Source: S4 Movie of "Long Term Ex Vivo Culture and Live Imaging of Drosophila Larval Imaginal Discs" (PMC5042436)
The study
The authors test a culture medium with a high insulin concentration for keeping Drosophila larval imaginal discs outside the animal, and film cell behaviour in eye, antennal and wing discs by confocal microscopy.

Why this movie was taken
It follows photoreceptor neurons in culture. One eye-antennal disc from a mid-third-instar larva, genotype elav>H2B-RFP, was embedded in low-gelling agarose under medium at 25°C. The red signal is a histone-RFP fusion in nuclei, driven by elav-Gal4, marking differentiating photoreceptor neurons; other cells are not specifically labelled. Photoreceptors group into clusters called ommatidia. Single panel. Z-stacks (30-60 slices for most movies) were taken on an inverted confocal; how each stack was turned into a frame is not stated. The printed clock (h:min:s) runs from 0:00:00 to 15:40:01, about 5 min per frame over 189 frames (calculated); the caption says 15.75 h. Scale bar 30 µm. Orientation is not labelled in the frames.

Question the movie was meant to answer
What happens, if anything, to the number, position and arrangement of labelled photoreceptor nuclei during culture and imaging?

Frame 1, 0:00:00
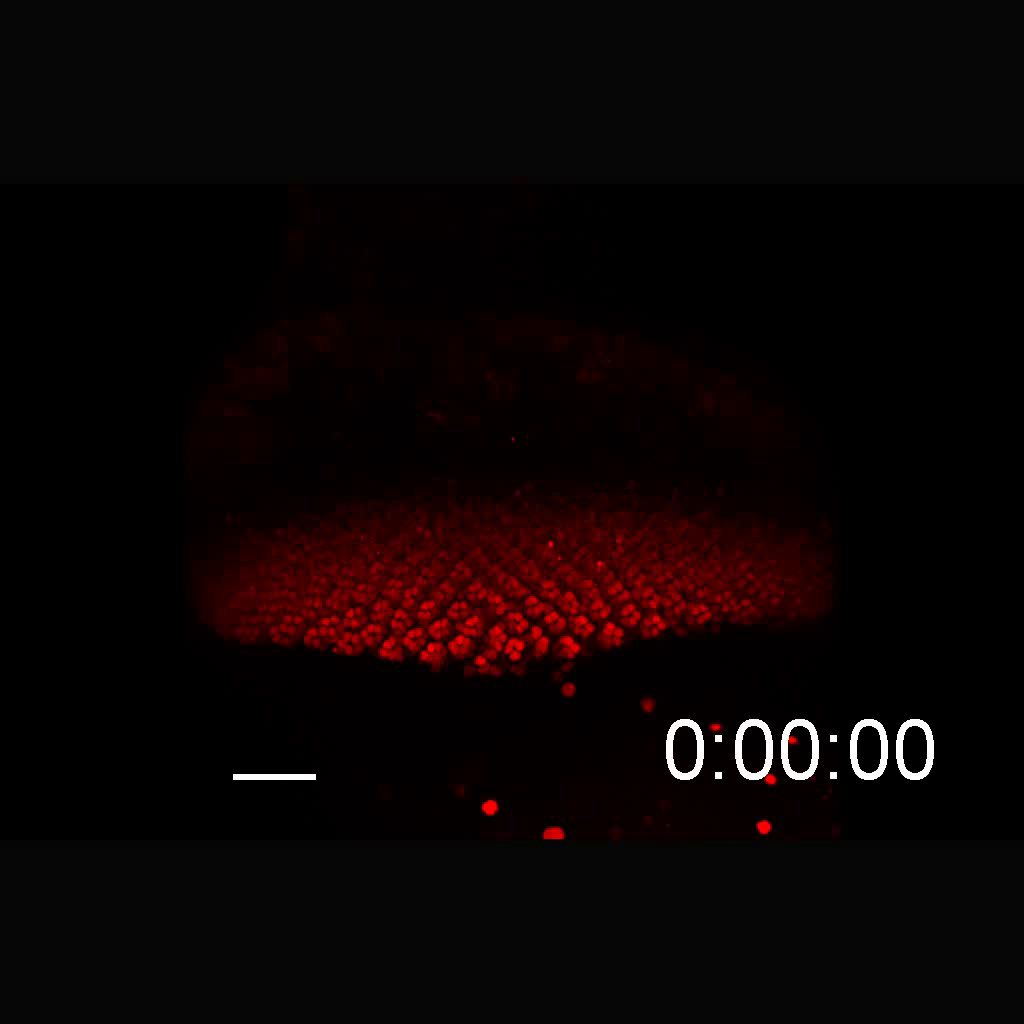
The developing fly eye is an epithelium that turns into neurons in a wave. In larvae, the morphogenetic furrow is known to sweep from posterior to anterior; behind it, each ommatidium is founded by R8, which uses EGFR signalling to help recruit R2/R5, R3/R4, R1/R6 and finally R7. New rows form about every two hours in vivo, so position across the disc records developmental age.

This disc has already patterned a broad field. Near one margin, strongly labelled nuclei form rosettes in regularly spaced diagonal rows, so these are probably the oldest, posterior ommatidia. Labelling fades through smaller, less resolved nuclei toward a largely unlabelled region, presumably anterior, where undifferentiated progenitors would lie. The gradient fits H2B-RFP building up as neurons age, although tissue curvature and depth could exaggerate it. Because Gal4 and RFP need time to accumulate, the labelled front should lag behind the furrow, which is itself unmarked. A few isolated labelled bodies lie beyond the posterior margin; their identity is uncertain.

The experiment asks whether cultured tissue keeps adding neurons at this front, and whether existing clusters hold their arrangement. One frame shows the pattern reached in the larva, not yet progress in culture.

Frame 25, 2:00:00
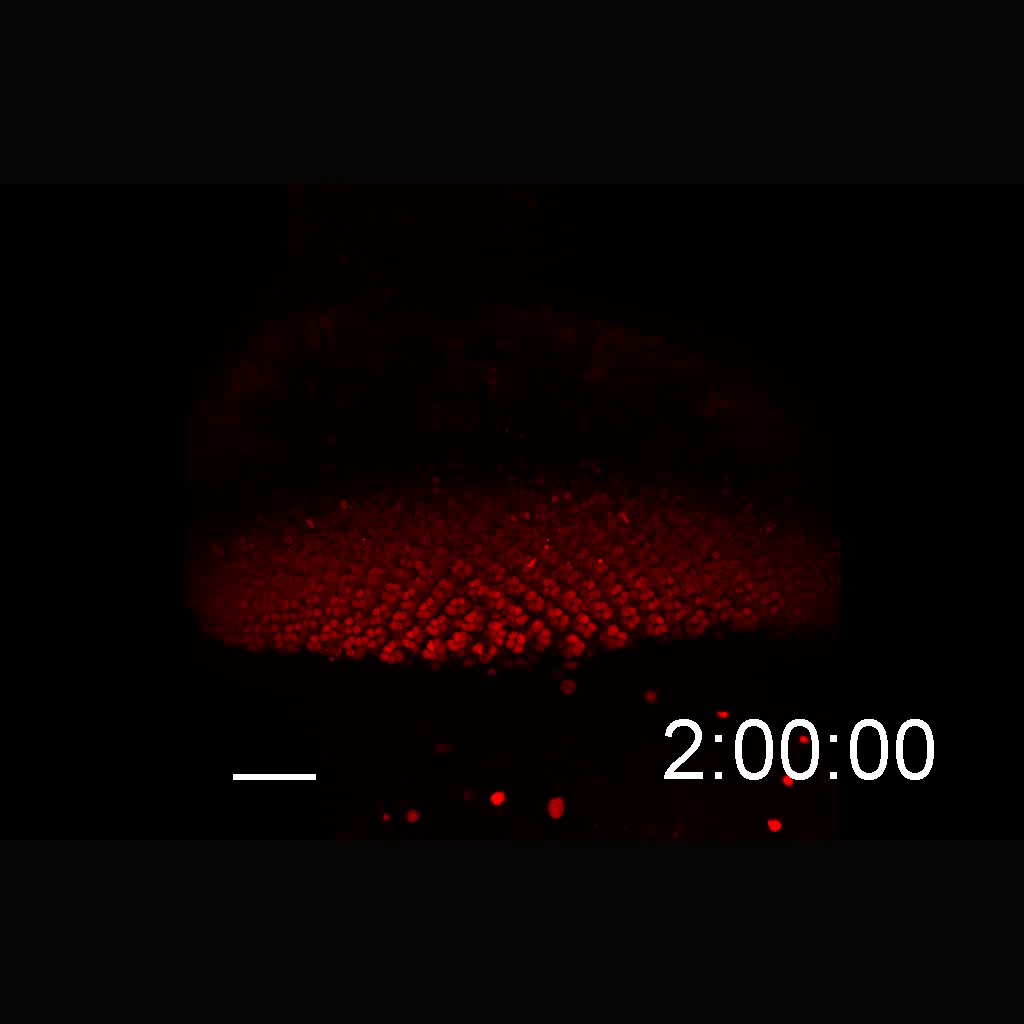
The established ommatidia hold together through their first two hours in culture. Posterior rosettes keep their multi-nucleus grouping and diagonal rows while shifting only slightly, so the junctions and neighbouring cells that fix each cluster in the epithelium are probably intact.

Progress at the young edge is less certain. Faint nuclei are now visible slightly farther anterior, by only a few micrometres, and many of the small spots there come and go. In vivo this time would allow about one new row, but no complete new row can be resolved, and reporter lag would hide recent recruitment.

A few compact or bar-like bodies stand out among the younger clusters. They could be condensed chromatin in cells of the second mitotic wave, which divide behind the furrow, or in dying cells; neither is established. Labelling dims and then partly recovers across the field, which fits focus or bleaching better than coordinated loss of elav activity.

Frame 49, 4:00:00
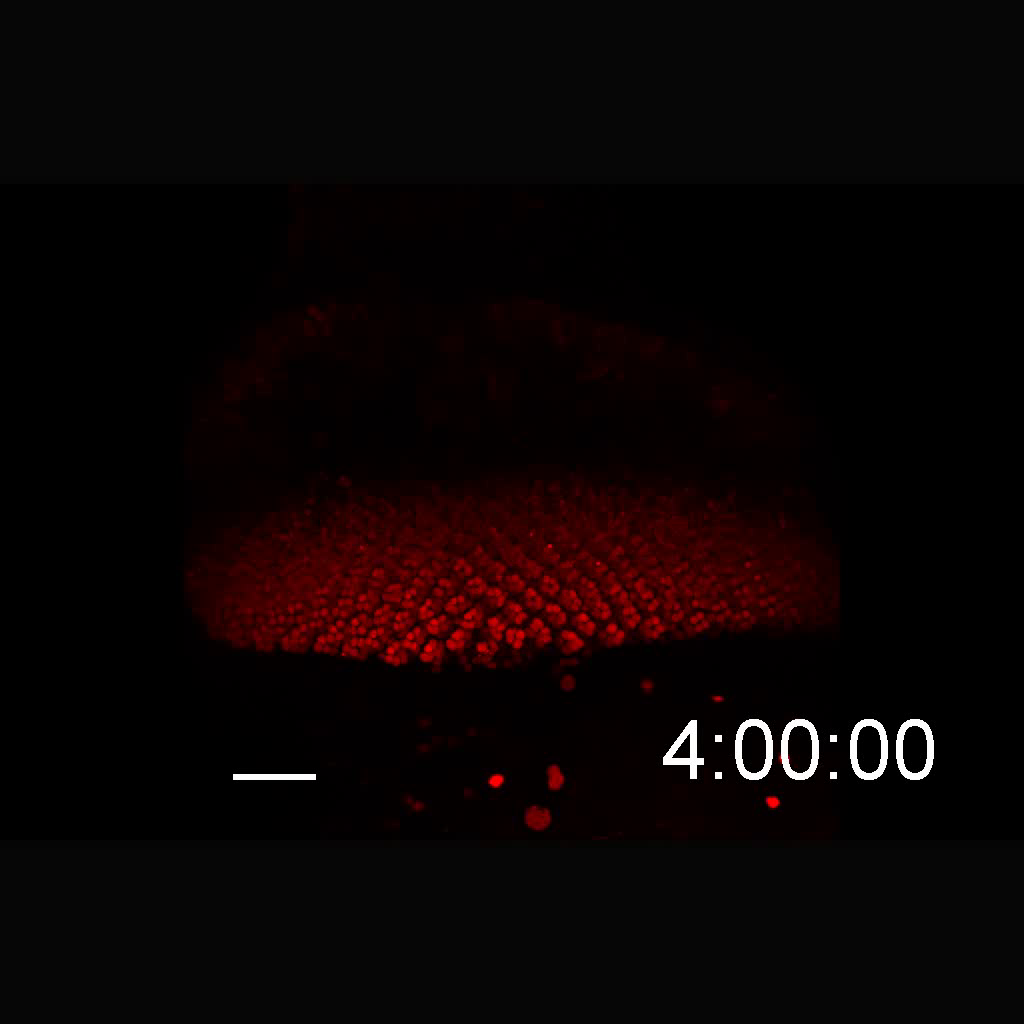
The differentiating retina continues to hold its pattern, and clusters of intermediate age are probably maturing in place. Diagonal rows can now be followed farther anterior from the rosettes, as expected if H2B-RFP accumulates in recruited photoreceptors, though a small tilt or focus change could also sharpen them. The posterior rosettes keep their neighbours. The labelled front advances only about 1 µm, so new row addition is still unproven.

The compact bodies noted earlier now separate into two kinds. The bars are probably metaphase plates: between 2:05 and 2:10, at two places near the front, a bar gives way to two spots roughly 5 µm apart straddling its position, and the spots then fade. That is the sequence a dividing second-mitotic-wave cell would show, and other brief spots follow. A few tiny specks persist beside the same clusters throughout, better fitting pyknotic debris or aggregates.

Beyond the posterior margin, labelled bodies move several micrometres toward the disc, the distant ones generally farthest, and another comes into view. This shared, graded motion suggests attached tissue shortening or relaxing rather than independent migration.

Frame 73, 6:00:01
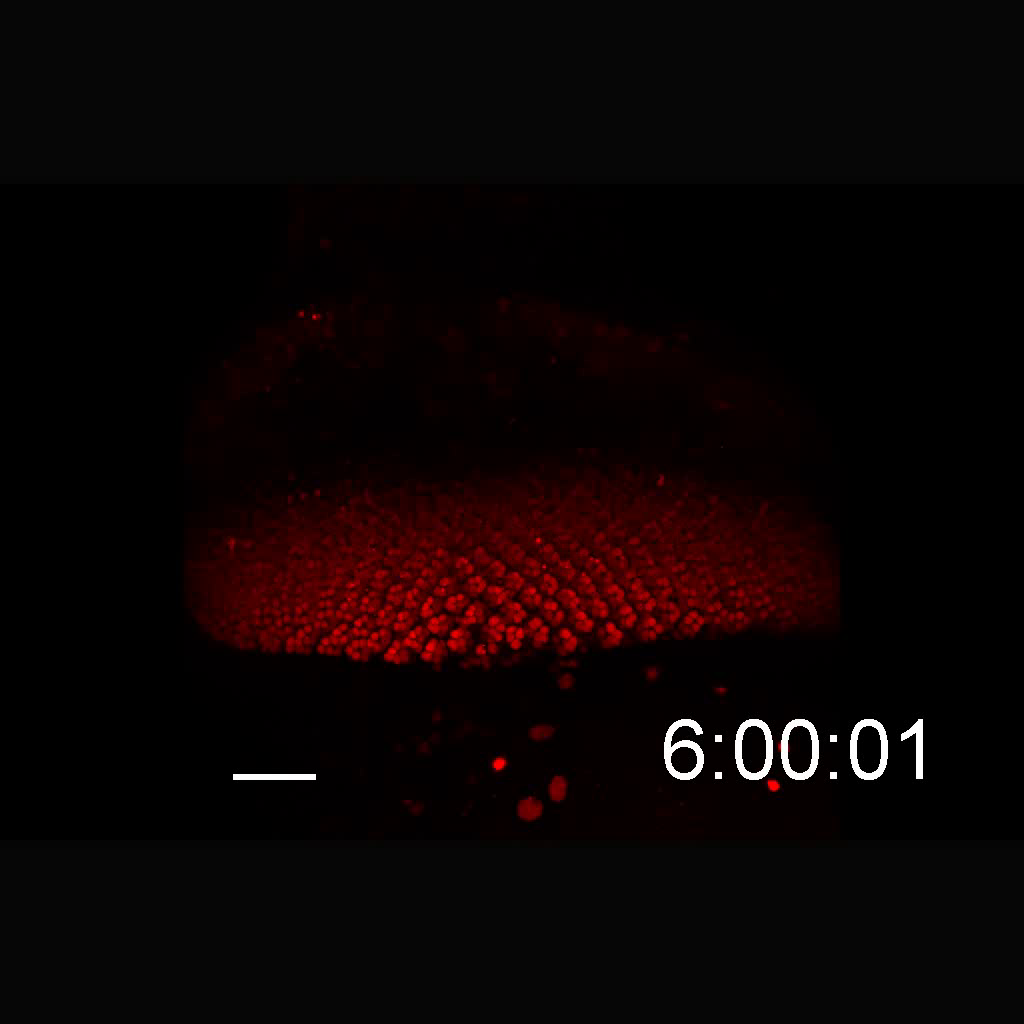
The retina keeps its architecture while its younger clusters probably continue to mature. Posterior rosettes retain their neighbours and number of visible nuclei, and ommatidia near one lateral end of the posterior margin now resolve into multi-nucleus groups. Faint nuclei reach a few micrometres farther anterior. This is compatible with slow recruitment and H2B-RFP build-up, but also with a small change in tilt, and no complete new row can be counted. Condensed bodies still come and go near the front, fitting the second mitotic wave without proving it.

Beyond the posterior margin, the cells now move individually. One large nucleus travels about 15 µm toward the disc, changing shape as it goes, while its compact bright neighbour moves about 6 µm and another large nucleus hardly shifts. A further nucleus enters and follows. This weakens my earlier idea of shared tissue shortening and favours migration. Glia, known to enter the eye disc through the optic stalk, are one candidate, as elav-Gal4 can be active in some glia; haemocytes are another.

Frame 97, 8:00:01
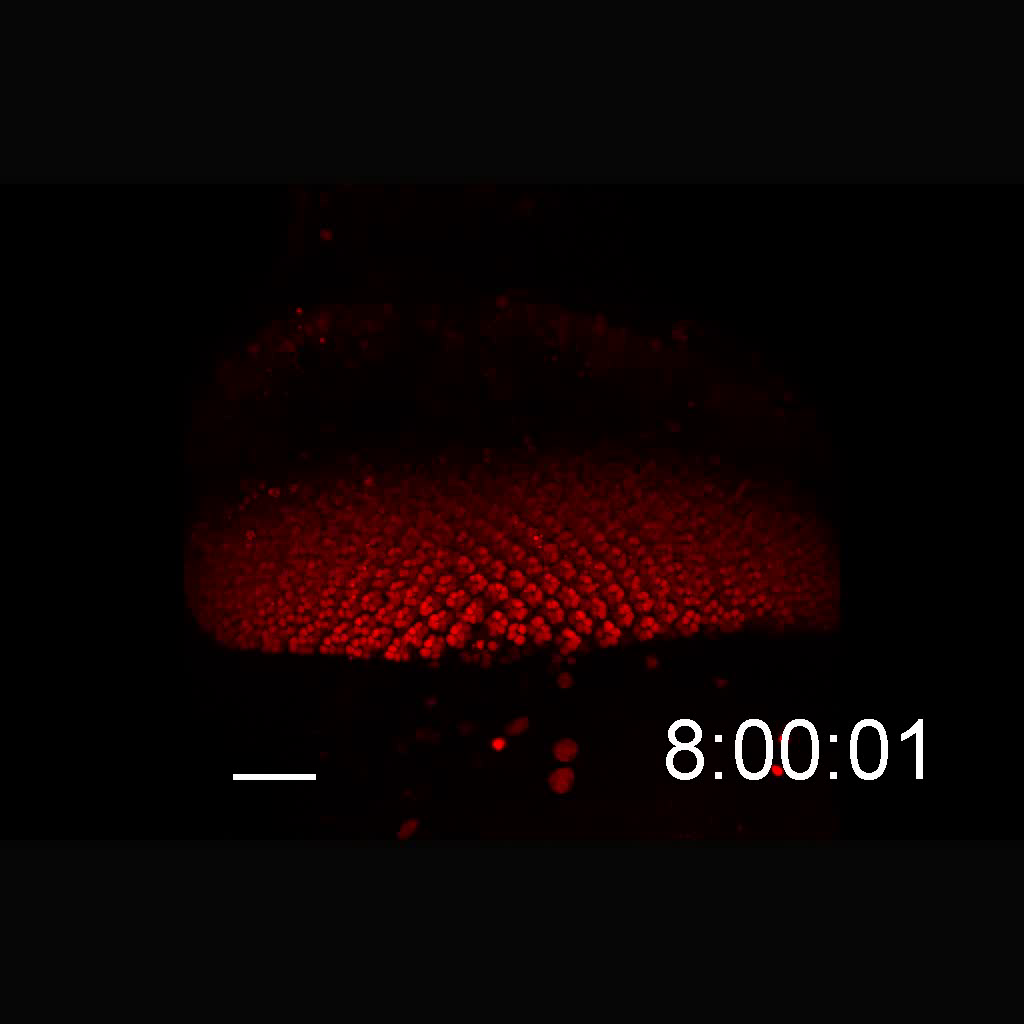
The retina is probably still maturing, and may be adding neurons, at its young edge while the older neurons hold their places. Faint nuclei now reach roughly 5 µm farther anterior, about what one new row would need, and clusters of middle age and along the lateral flanks resolve more clearly. The posterior rosettes barely move, so the tissue has not simply slid anteriorly. This is the best evidence so far for H2B-RFP accumulating in more recently recruited photoreceptors. Dim spots near the anterior edge also sharpen, however, so a change in focus or tilt may contribute, and no complete new row can be counted.

Beyond the posterior margin, two large nuclei each travel about 15 µm over the interval, one straight toward the disc and the other obliquely until it lies just behind the first. A third shifts sideways and elongates, while the nucleus nearest the disc hardly moves; another enters farther back. Such different paths strengthen the case for active migration, possibly by glia.

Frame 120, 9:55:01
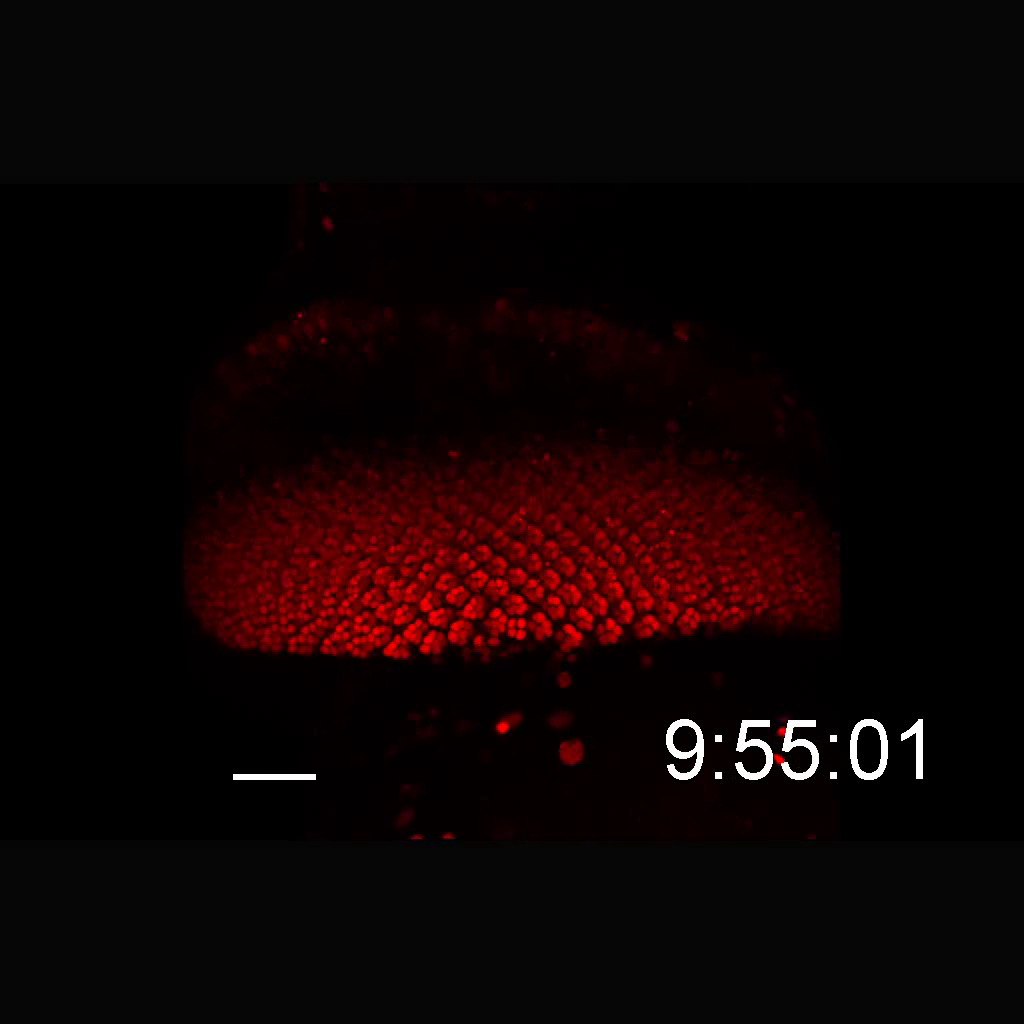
The retina is probably still adding neurons at its anterior edge. Faint nuclei reach about another 5 µm forward while the posterior rosettes hold their places and neighbours. This repeats the previous interval's advance, so continued recruitment with H2B-RFP build-up is now more likely than a one-off focus change, although slow tilting could still contribute and no complete new row can be counted. Behind the edge, middle-aged and flank ommatidia resolve into clearer multi-nucleus groups, as expected if their later-recruited photoreceptors are gaining reporter. Small condensed spots still come and go along the front.

Beyond the posterior margin, the two large nuclei keep moving toward the disc in single file, each by roughly 11 µm. The leader dims steadily, probably by moving out of focus, perhaps beneath the epithelium as migrating glia would. The compact bright body closes on its elongated neighbour, the nucleus nearest the disc stays put, and two more labelled bodies enter from farther back.

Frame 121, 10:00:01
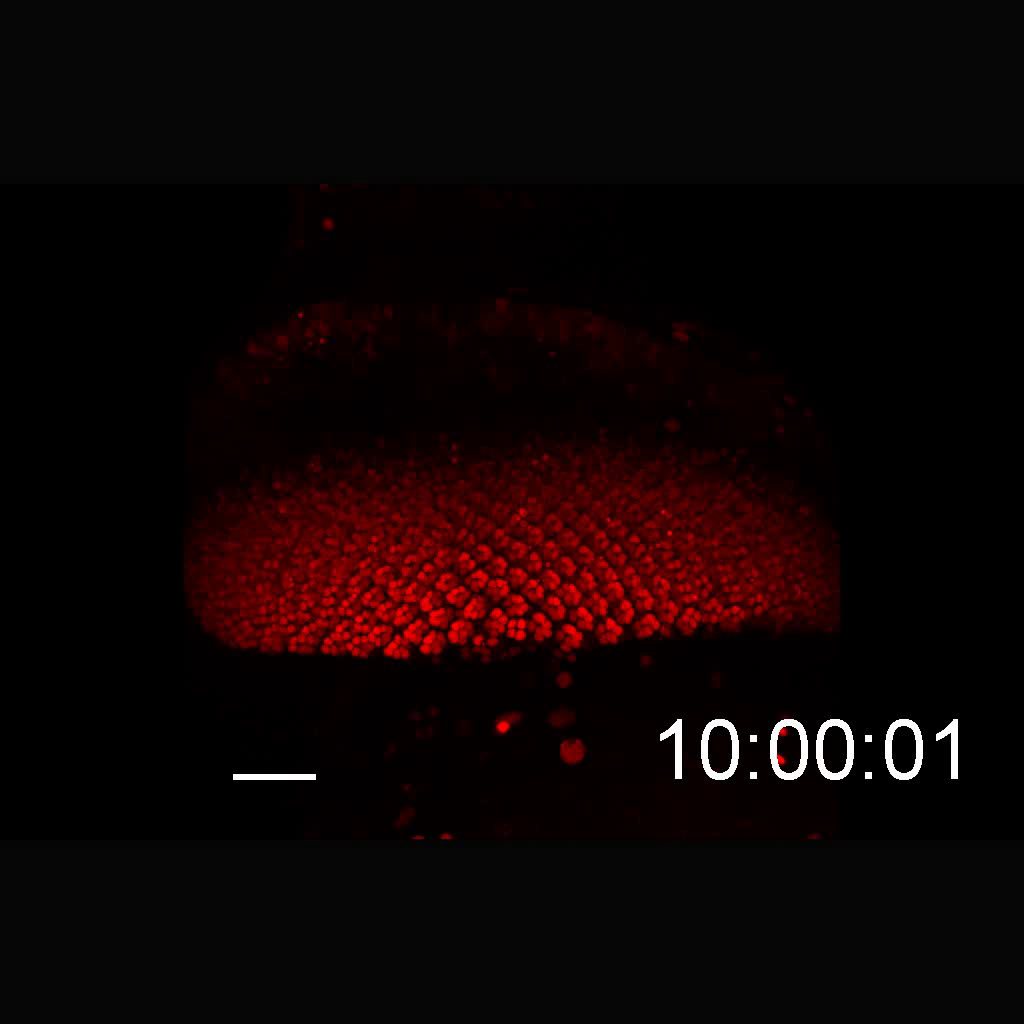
The retina holds steady over these five minutes, as expected when a new ommatidial row takes about two hours in vivo. The rosettes keep their neighbours and visible nuclei, and the young edge does not measurably advance. Slight changes in sharpness at the flank are no larger than frame-to-frame flicker, so they say nothing about maturation.

The one fast event is probably a cell division near the front. A short condensed bar, lying roughly parallel to the front, is replaced by two smaller spots about 4 µm apart, one on either side of its former position. That is what a metaphase plate splitting into anaphase chromosomes would look like, and it strengthens the second-mitotic-wave reading of these brief bodies, although one pair of frames cannot exclude unrelated spots.

Beyond the posterior margin, the two large nuclei shift toward the disc by less than 1 µm, in line with their earlier slow pace. The nucleus nearest the disc stays put.

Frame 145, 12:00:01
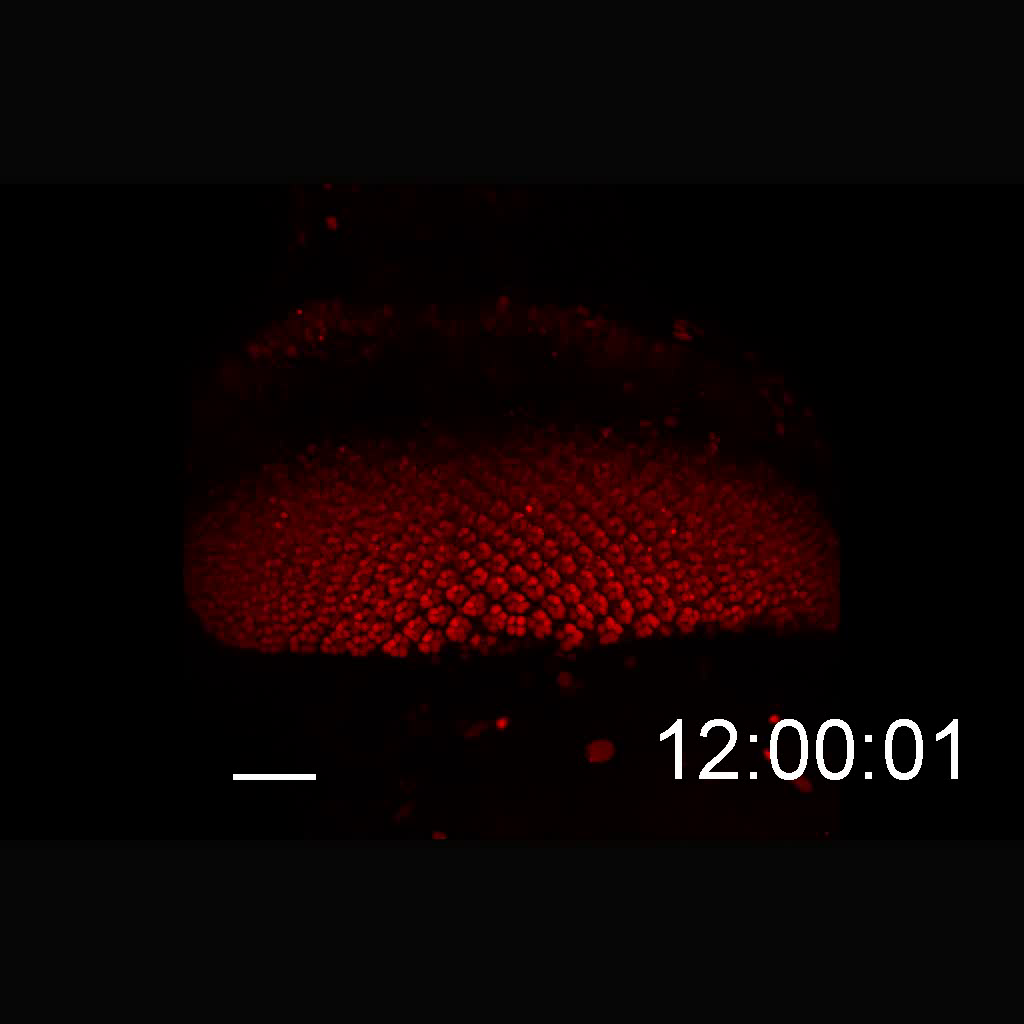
The retina probably continues to add neurons at its young edge. Faint nuclei reach roughly another 3–5 µm anteriorly, allowing for dimming, while the posterior rosettes keep their neighbours and shift only about 1 µm. This third advance fits continued recruitment with H2B-RFP accumulation, although slow tilting is not excluded and no complete row can be counted. Brief condensed spots still appear along the front, so cells there are probably still dividing. From about 11:15 the rosettes dim without losing visible nuclei. Labelled bodies behind the disc dim in parallel, so the imaging probably changed; neuronal loss is an unlikely explanation.

Beyond the posterior margin, the single-file movement breaks down. The leading large nucleus fades from view, probably by changing depth, while its follower turns and travels about 10 µm parallel to the margin, flattening as it goes. My earlier impression of one shared route toward the disc was therefore too simple. An elongated newcomer advances about 20 µm toward the disc, fastest in the last 40 minutes, while the nucleus nearest the margin stays put. Such independent steering supports active migration, possibly by glia.

